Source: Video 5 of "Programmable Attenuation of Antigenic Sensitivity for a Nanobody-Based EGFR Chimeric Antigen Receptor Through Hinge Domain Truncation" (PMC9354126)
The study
The authors build chimeric antigen receptors (CARs) that recognise human EGFR through camelid single-domain antibodies (nanobodies), and test them in Jurkat cells, primary human T cells and mouse xenografts against target cells with different EGFR levels.

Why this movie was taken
It is one of a series pairing the CAR-T cells with different tumour lines. Primary human donor T cells, transduced with a lentivirus encoding an EGFR CAR (sdAb021-BBz according to the text) and a green fluorescent marker, share a well at low density with Ramos lymphoma cells, which are EGFR-negative. Target cells carry red nuclear mKate2. Single panel: transmitted light with green and red fluorescence overlaid, Incucyte live imaging in a 96-well plate. One image every 2 h for 7 days; clock printed. Scale bar 400 µm; field 1.04 x 0.78 mm. The cell line comes from the caption, not from a label in the frames; the exact cell ratio and donor are not stated.

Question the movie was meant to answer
How do the numbers and arrangement of red target cells and green CAR-T cells change over time in this co-culture?

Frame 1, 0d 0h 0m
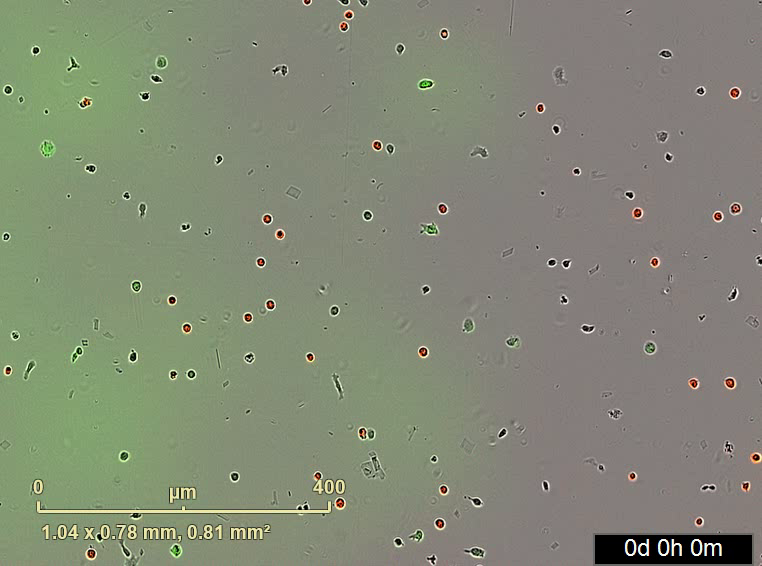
Two human lymphoid populations share this well, and at this point they have barely met. The targets are Ramos cells, a Burkitt lymphoma B-cell line that normally grows in suspension and divides about daily. The effectors are donor T cells carrying a CAR whose nanobody recognises EGFR and, as the name BBz implies, signals through 4-1BB and CD3ζ. In other CAR-T systems, antigen binding clusters these receptors and triggers perforin and granzyme release, cytokine secretion and proliferation. Ramos cells lack EGFR, so the co-culture probes specificity: will the T cells spare targets that the CAR should not see? Killing could still come from CAR signalling without antigen or from the native T-cell receptor responding to a foreign donor's cells.

Roughly three dozen mKate2-positive Ramos cells lie scattered, mostly round and single, with only a few touching a neighbour. Fewer cells clearly carry the CAR marker; some are round and others irregular, and uneven background fluorescence makes dim ones hard to call. Many small cells show neither label, and are probably untransduced or weakly expressing T cells, some perhaps dying, among debris. No cluster or expanding colony has formed, so this is the baseline for both growth and killing.

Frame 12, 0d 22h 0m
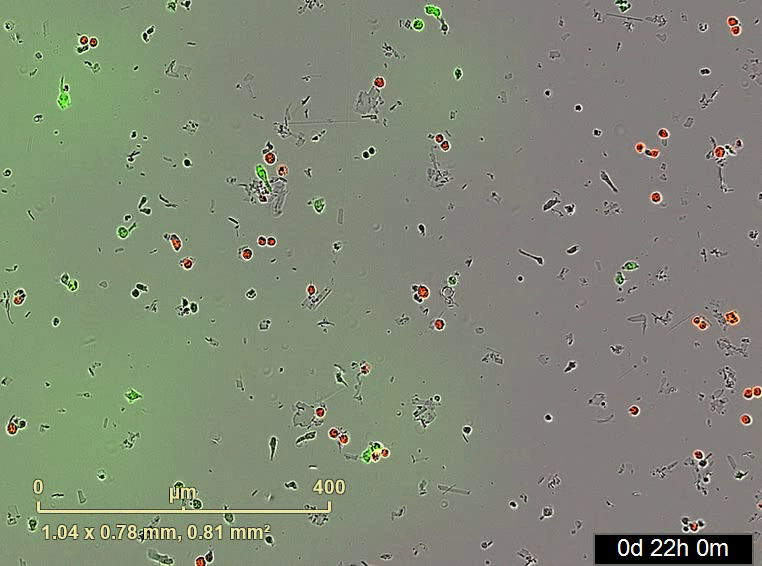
The Ramos cells are surviving and beginning to divide, with no sign yet of widespread killing. Between 0 h and 2 h most cells shift together by about 75 µm while keeping their pattern, so the field was re-framed or the layer drifted as a whole; they did not crawl. After that they mostly stay put, so individuals can be followed. Several that were single until about 14 to 18 h are now touching pairs of mKate2-positive nuclei, as expected of daughters that have not separated. Numbers have risen only modestly, from roughly three dozen to the low forties, which fits a first round of division just starting.

The T cells have become more active: several marker-positive and unlabelled cells are now elongated or tailed, the polarised shape of crawling lymphocytes, and they change shape and place between images. Some CAR-marked cells meet targets. One small mixed cluster, present from about 8 h, still contains Ramos cells with bright nuclei, so contact has not led to obvious target loss. That is consistent with no EGFR to engage the CAR, although slow or rare killing cannot be excluded. The CAR-marked cells remain sparse, perhaps fifteen or so, without clear expansion.

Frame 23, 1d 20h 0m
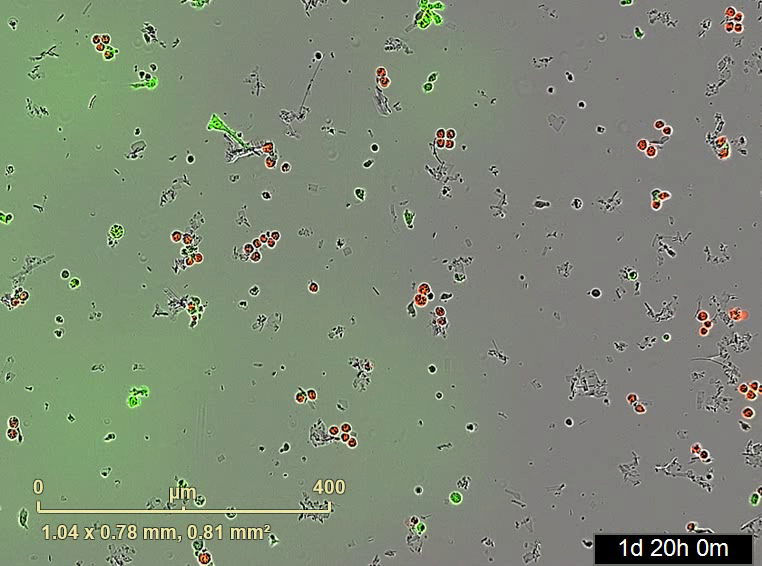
The Ramos population is growing through the T cells' presence: mKate2-positive cells have risen from the low forties to roughly 65 to 70 in 22 h, close to the expected daily doubling. Growth is clonal. Single cells became pairs and several pairs became tight groups of four, because daughters move little and stay where they were born.

The best test of specificity is a Ramos cell that divided between 0d 22h and 1d 0h, just as a large CAR-marked cell came within a cell's width of it. The CAR cell then lay against the daughters until about 1d 14h, and both still have labelled nuclei. Contact here did not trigger prompt killing, which fits absent EGFR. The CAR cell has since let go: by 1d 20h its body has moved off behind a broad front, trailing a thin stalk back toward the daughters, the front-and-tail shape of a migrating T cell (PMC2808253). A few dim targets in mixed clumps could be dying.

CAR-marked cells are motile and have become more numerous, from about fifteen to about thirty. Division, arrivals and brightening of dim cells could all contribute; the group at the field edge grew mostly after 1d 16h.

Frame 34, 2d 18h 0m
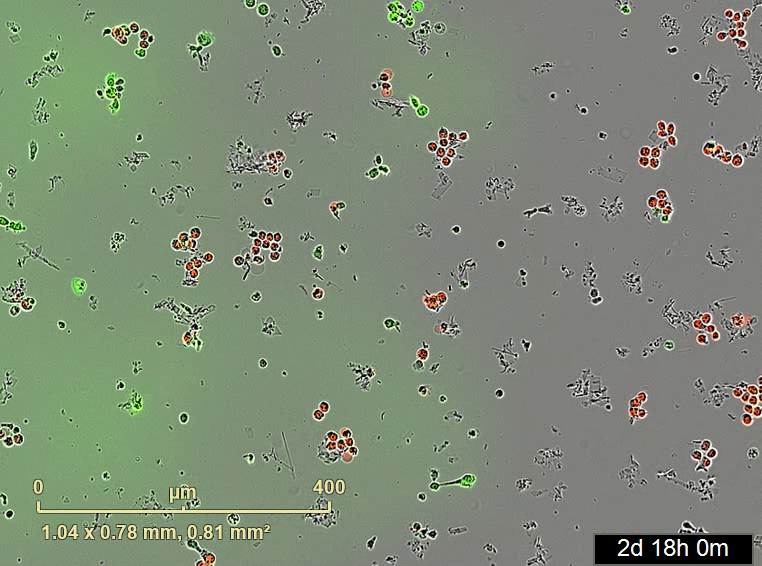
The Ramos population has nearly doubled again, from about 65 to 70 mKate2-positive cells to roughly 120 to 130, so its net growth is not slowing under the T cells. Division is clustered within clones: one tight group of four held until 2d 10h, had about seven cells at 2d 12h and eight by 2d 14h, so all four sisters divided within about 4 h, as expected of cells with similar cycle timing. Growth is uneven, and some cells did not visibly divide.

CAR-marked cells lie within or against several expanding colonies. One colony with a marked cell in its middle roughly doubled, strengthening the case that contact does not activate effective killing. The large CAR cell that had been moving off from two daughters thinned to a thread by 1d 22h and was small and rounded by 2d 2h, when one of those daughters divided again. Contact had therefore not stopped its cell cycle. Some targets die or stall: pale, swollen bodies appear beside two colonies without an obvious CAR partner, probably background death, while one mixed clump stays small.

The CAR-marked cells remain motile and gather loosely, but after their earlier rise they now hold at about thirty, with no clear antigen-driven expansion.

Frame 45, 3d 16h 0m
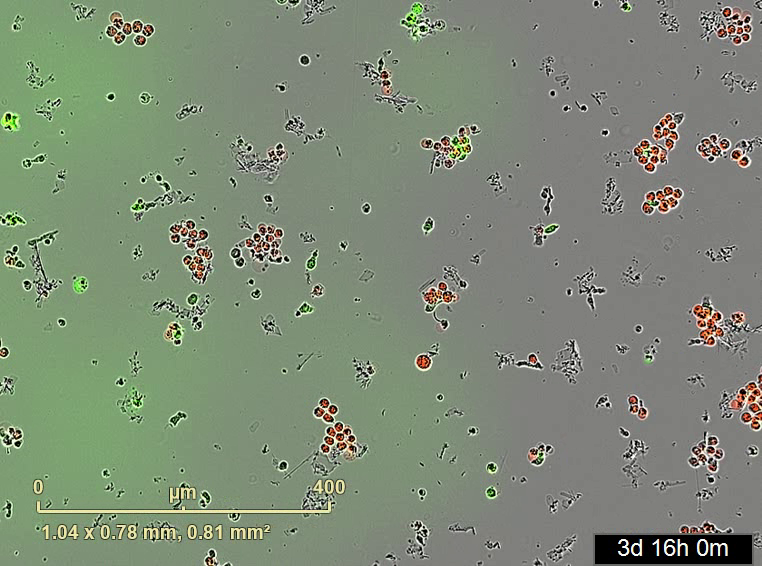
The Ramos population is still growing, but more slowly: mKate2-positive cells rise from about 120 to 130 to perhaps 150 to 170, short of the earlier near-doubling. The slowdown is uneven. The adjoining four-cell clusters fused into a colony of roughly twice the size, while some colonies barely grew.

CAR-marked T cells have begun converging on one colony. One reached its edge by about 3d 2h, and several were packed into it by 3d 10h and remain there. Its targets had grown from eight to about eleven by 3d 6h, but show no further clear increase once the T cells moved in, so low-level killing or a response of native T-cell receptors to foreign cells is possible. Against contact being generally lethal, another colony grew from about five to nine cells with a CAR cell moving through it.

One Ramos cell swelled markedly while keeping its nuclear label, probably after arrest or failed division. Some loose targets come and go, so their losses cannot be called deaths. The CAR-marked cells are not expanding: their number holds near thirty, while the area of marker signal falls by roughly a quarter.

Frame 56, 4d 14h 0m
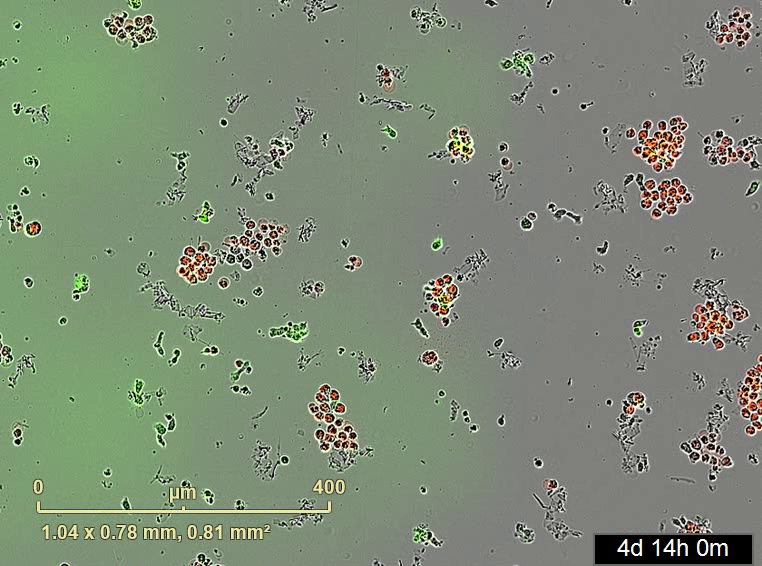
The Ramos population keeps growing, though below a daily doubling: mKate2-positive cells rise from about 150 to 170 to roughly 190 to 210, an approximate count because cells now overlap in dense colonies. Growth is strongest in two neighbouring colonies toward the right, which expand from about 15 to the low twenties and from about 10 to 17 or 18. The larger changes from an elongated chain into a compact mass around 4d 4h, probably by cell adhesion and rearrangement.

CAR-marked T cells keep moving between colonies. Several gather against a central colony by 4d 10h; it keeps its targets but only edges from about eight to about ten. The left colony of the central-left pair, with marked cells inside for most of the interval, rounds into a ball without clear growth, and the colony they packed earlier contracts to perhaps eight or nine visible targets. Local killing, dispersal or stacking could each explain this.

One death can be followed: the swollen Ramos cell pushes out a smooth mKate2-filled bleb from 4d 8h, which balloons until 4d 12h and is gone by 4d 14h, leaving a shrunken, dimmer cell and fine particles nearby. The membrane probably ruptured, after failed division or from T-cell attack, since T cells came close at 4d 8h to 4d 10h. Overall, the T cells are not containing these EGFR-negative targets.

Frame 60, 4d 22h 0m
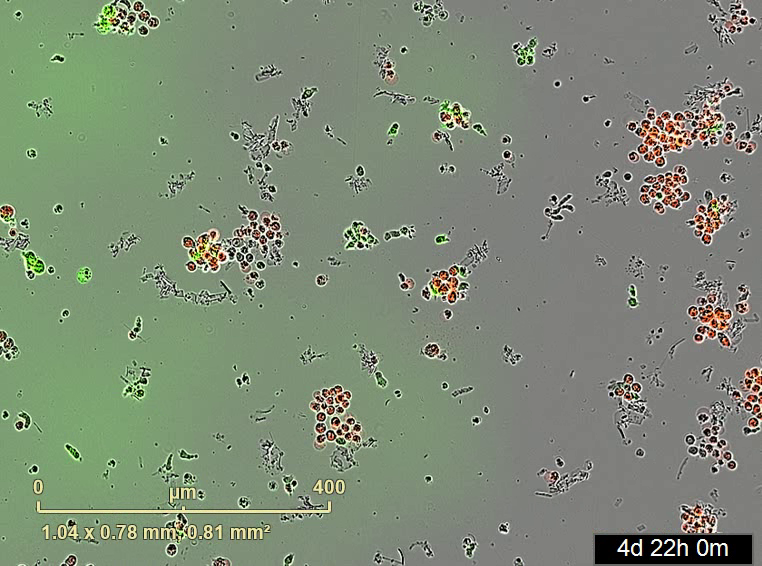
The Ramos population is still holding up under increasing T-cell contact, but part of its gain is now relocation rather than division. Between 4d 20h and 4d 22h, a clump of a dozen or so mKate2-positive cells carrying a CAR-marked cell appears beside the two neighbouring right-hand colonies. It arrived whole, perhaps from a similar clump seen near the lower edge at 4d 20h. The loose colony nearby shifted against the larger one in the same step, as weakly attached suspension cells can. True growth continues too: that larger colony had already expanded from the low twenties toward 30.

CAR-marked T cells enter or flank more colonies, including the upper-left one, without clearing them, and one group appears to migrate together across the middle. The exception is the small colony packed with CAR cells since day 3, now down to about five or six visible targets. Limited local killing there is more plausible, though shedding and overlap could contribute.

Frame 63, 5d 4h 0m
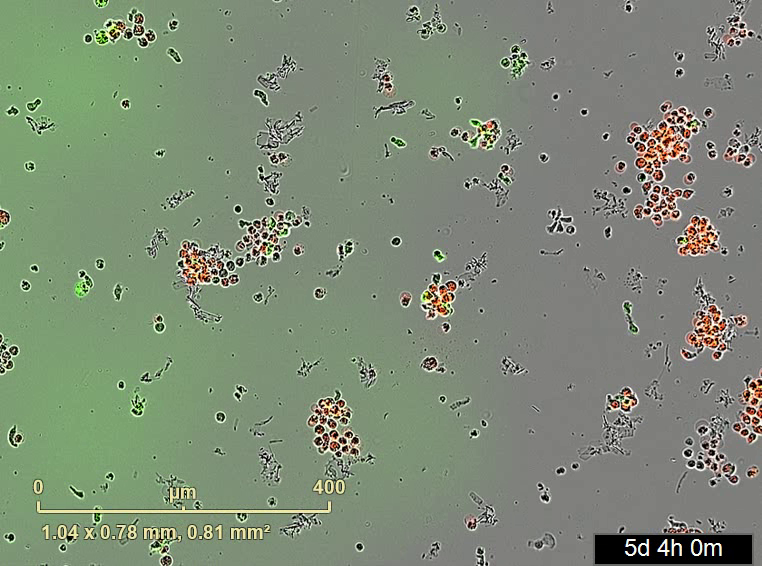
The Ramos colonies are mostly being rearranged over these six hours, with little net growth that can be separated from movement. The clump that arrived at the right touches the neighbouring colony at 5d 0h, then stands apart again as a tighter ball by 5d 4h. The colony it leaves is now bridged to the largest one above. Three labelled targets with an elongated unlabelled cell appear nearby only at 5d 2h, and a clump at the lower edge slides largely out of view, so local losses here need not be deaths. Weak adhesion between suspension cells, plus T-cell crawling or fluid drift, probably explains this.

The CAR-marked group in the middle disperses by 5d 0h as marked cells appear in the right-hand colony of the central-left pair; some may have migrated there. That colony keeps its targets through 5d 4h. The small CAR-packed colony drifts as a unit, still holding a few targets among elongated T cells, so slow local killing remains possible but no rapid clearance is seen.

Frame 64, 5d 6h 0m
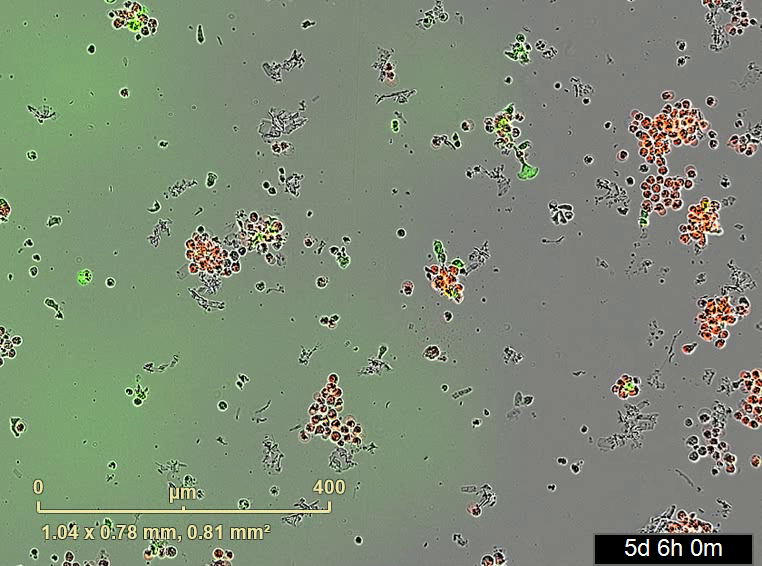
The CAR-marked T cells are actively searching and changing partners, while the Ramos colonies persist with no clear net growth or loss over these two hours. The clearest sign is at the small colony the T cells have packed since day 3: a marked cell, or a short chain of them, now reaches out of it on a narrow stalk ending in a broad fan, probably an actin-driven lamellipodium leading a crawling lymphocyte. The colony has loosened and still holds several targets, some only dimly labelled, so slow local killing stays unresolved.

The elongated marked cell that was alone in the open has left its place. Marked cells now lie below the middle right-hand colony and inside the small lower-right one, where Ramos cells ring a bright marked cell. Either could be the traveller, but two-hour sampling cannot link them. Both colonies keep labelled nuclei, so these contacts have not caused visible rapid killing. Elsewhere colonies mainly reshape, as loosely adherent suspension cells can.

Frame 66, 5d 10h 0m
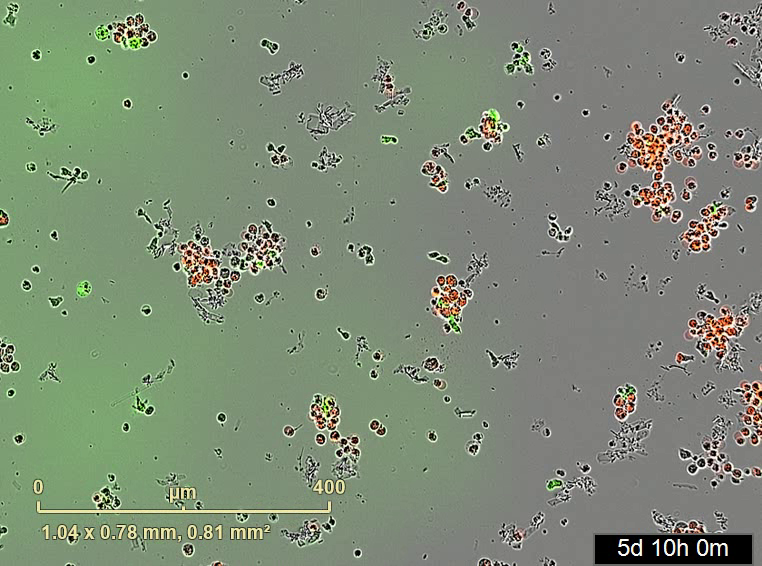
The Ramos colonies are still being pulled apart and reassembled faster than they visibly grow, and the T cells keep changing partners without clearing them. The triangular lower-central colony, with no obvious marked T cell at 5d 6h, breaks up by 5d 8h into a loose chain touching a CAR-marked cell and a separate clump to its right. By 5d 10h a tight cluster surrounds a marked cell, with a smaller group and a few singles nearby. The separate clump has left its place, perhaps rejoining or drifting away, so the smaller local count need not mean death. T-cell crawling could loosen such weak contacts, but drift could too.

At the long-packed colony, the fan and stalk are gone by 5d 8h, as expected of a transient lamellipodium; several labelled targets remain. The ring around a marked cell at lower right opens into a short cluster, its targets still labelled. The central colony also persists while marked cells shift around it, again arguing against rapid killing on contact.

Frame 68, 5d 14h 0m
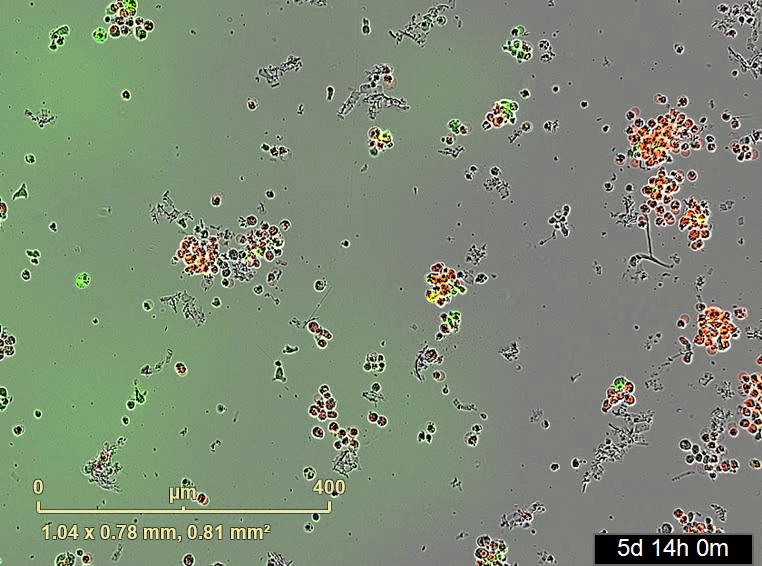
The CAR-marked T cells continue to join and leave targets without visibly clearing them. The clearest test is the lower-central cluster that ringed a marked cell at 5d 10h. By 5d 12h that cell is no longer visible there and the ring has loosened, yet several nearby Ramos cells still carry nuclear label at 5d 14h. Conversely, a marked cell in the open upper middle is surrounded by a few targets at 5d 14h. They may have come from a small nearby group that left its place, but this cannot be traced.

At the right, the middle colony and the neighbouring ball merge by 5d 12h, then separate again, and the bridge to the largest colony opens. Such rapid reversal fits weak adhesion plus crawling or drift, not growth or death. The central colony keeps its targets as marked cells shift around it. The small CAR-rich upper-middle colony retains only a few, leaving limited local killing unresolved.

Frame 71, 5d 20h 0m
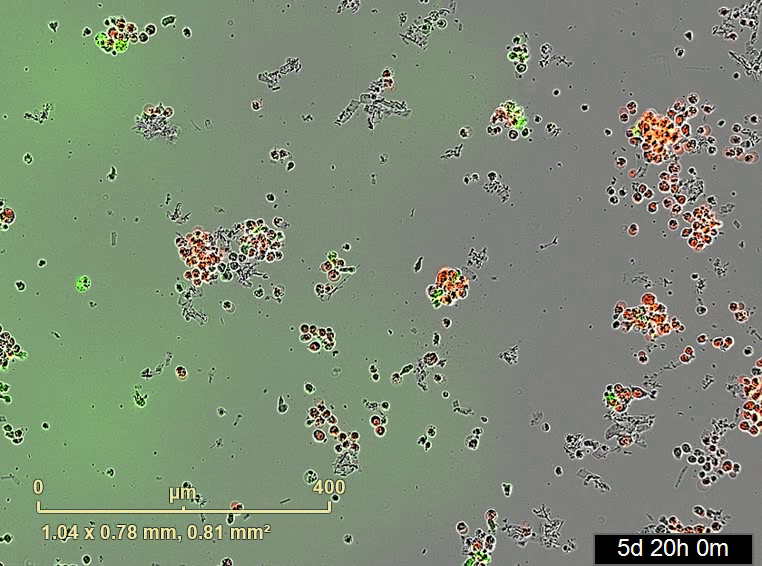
The T cells are still moving through Ramos colonies without clearing them, and the middle right-hand colony gives the clearest test. Marked cells flank and enter it at 5d 16h. By 5d 18h it has fallen apart into loose singles and small groups, with no bright marked cell evident among them, and many still carry mKate2-positive nuclei at 5d 20h. That looks more like loss of adhesion than killing, through T-cell crawling or drift, though a few deaths could be missed.

The colony below keeps its labelled targets when a marked cell reaches its side at 5d 18h. By 5d 20h a colony with marked cells inside lies to the left, probably the same one shifted, with stragglers behind. One of its targets is enlarged, perhaps before or after a failed division.

The central colony rounds into a compact ball with marked cells at its edge. The small CAR-rich upper-middle colony retains some dim targets, so limited local killing remains unresolved. Net growth cannot be separated from this rearrangement.

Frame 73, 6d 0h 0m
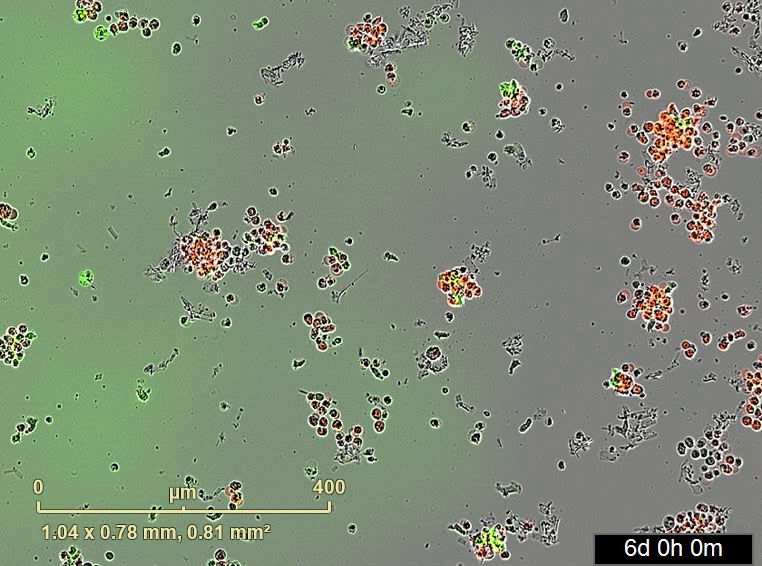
The CAR-marked T cells still separate from and regroup with Ramos cells, and the long-contested upper-middle colony now argues less for killing. Its marked cells, spread among dim targets at 5d 20h, gather on one side by 6d 0h, exposing at least half a dozen labelled Ramos cells. The earlier low counts there were therefore probably due partly to overlap, though slow local killing is not excluded.

The upper-left colony stretches into a chain by 5d 22h, with marked cells at one end, then splits; the trailing targets stay labelled. In the largest colony, marked signal shifts from one flank to the other without visible target loss, which fits crawling without cytotoxic engagement.

Some local changes are again relocation. A substantial Ramos clump appears near the top by 5d 22h, too abruptly for division, while the right-hand colony of the central-left pair shrinks. Cells may have moved between them, but this cannot be traced. Neither net growth nor clearance is evident.

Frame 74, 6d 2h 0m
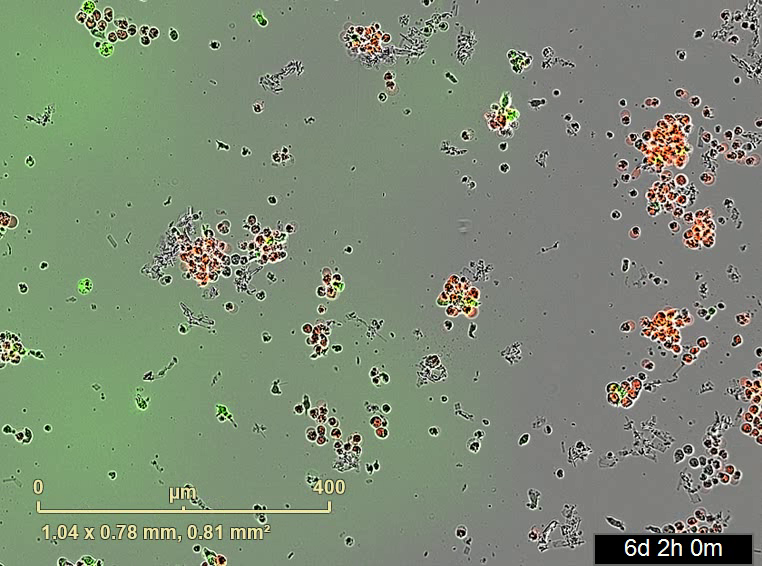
The Ramos cells are drawing together again at the right, as weakly adherent B cells can, rather than dying. The largest colony becomes more compact, and the loose chain below it gathers into two tighter clusters, with a dimly marked cell at the edge of the upper one. Two hours is too short for much division, so the denser look reflects aggregation more than growth.

The CAR-marked T cells keep shifting within these contacts: marker signal in the largest colony moves from its upper side to its lower and right flanks, and in the central colony it also changes sides, while both retain labelled nuclei. The small lower-right colony opens around its marked cell, with several targets still labelled. In the upper-middle colony, marked cells separate and one elongates away, leaving a few visible targets.

A mixed clump near the lower edge leaves its place within one interval. Drift out of view is likelier than killing, but its targets' fate is unknown.

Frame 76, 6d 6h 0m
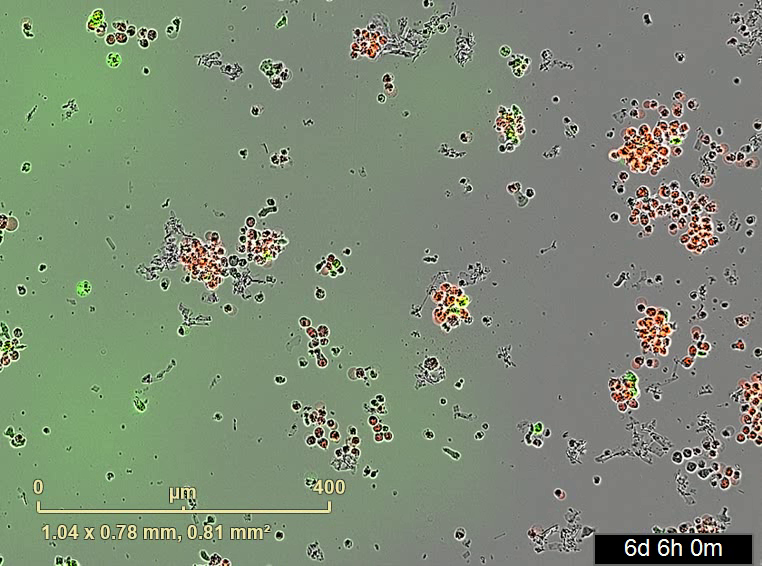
The Ramos aggregates are opening up again, so the compaction I described at 6d 2h was temporary. The largest colony is still dense at 6d 4h but by 6d 6h has spread into a flatter sheet of individually visible, mKate2-positive cells. The upper of the two clusters below it loosens and bridges to the lower one. Spreading exposes cells that were stacked, so the fuller look need not mean division; weak adhesion, with T-cell crawling or drift, probably explains it.

CAR-marked T cells keep circulating without visible rapid killing. In the central colony, marked cells bulge from the lower left at 6d 4h and lie on the right by 6d 6h, while its labelled targets persist. The small lower-right colony likewise keeps its targets as marked signal crosses from one side to the other. In the upper-middle colony, the marked cell reaching outward at 6d 4h is drawn back into a mixed column with dim targets, leaving slow killing there unresolved. The top colony shrinks, but cells appear beside it at 6d 4h, so some probably dispersed.

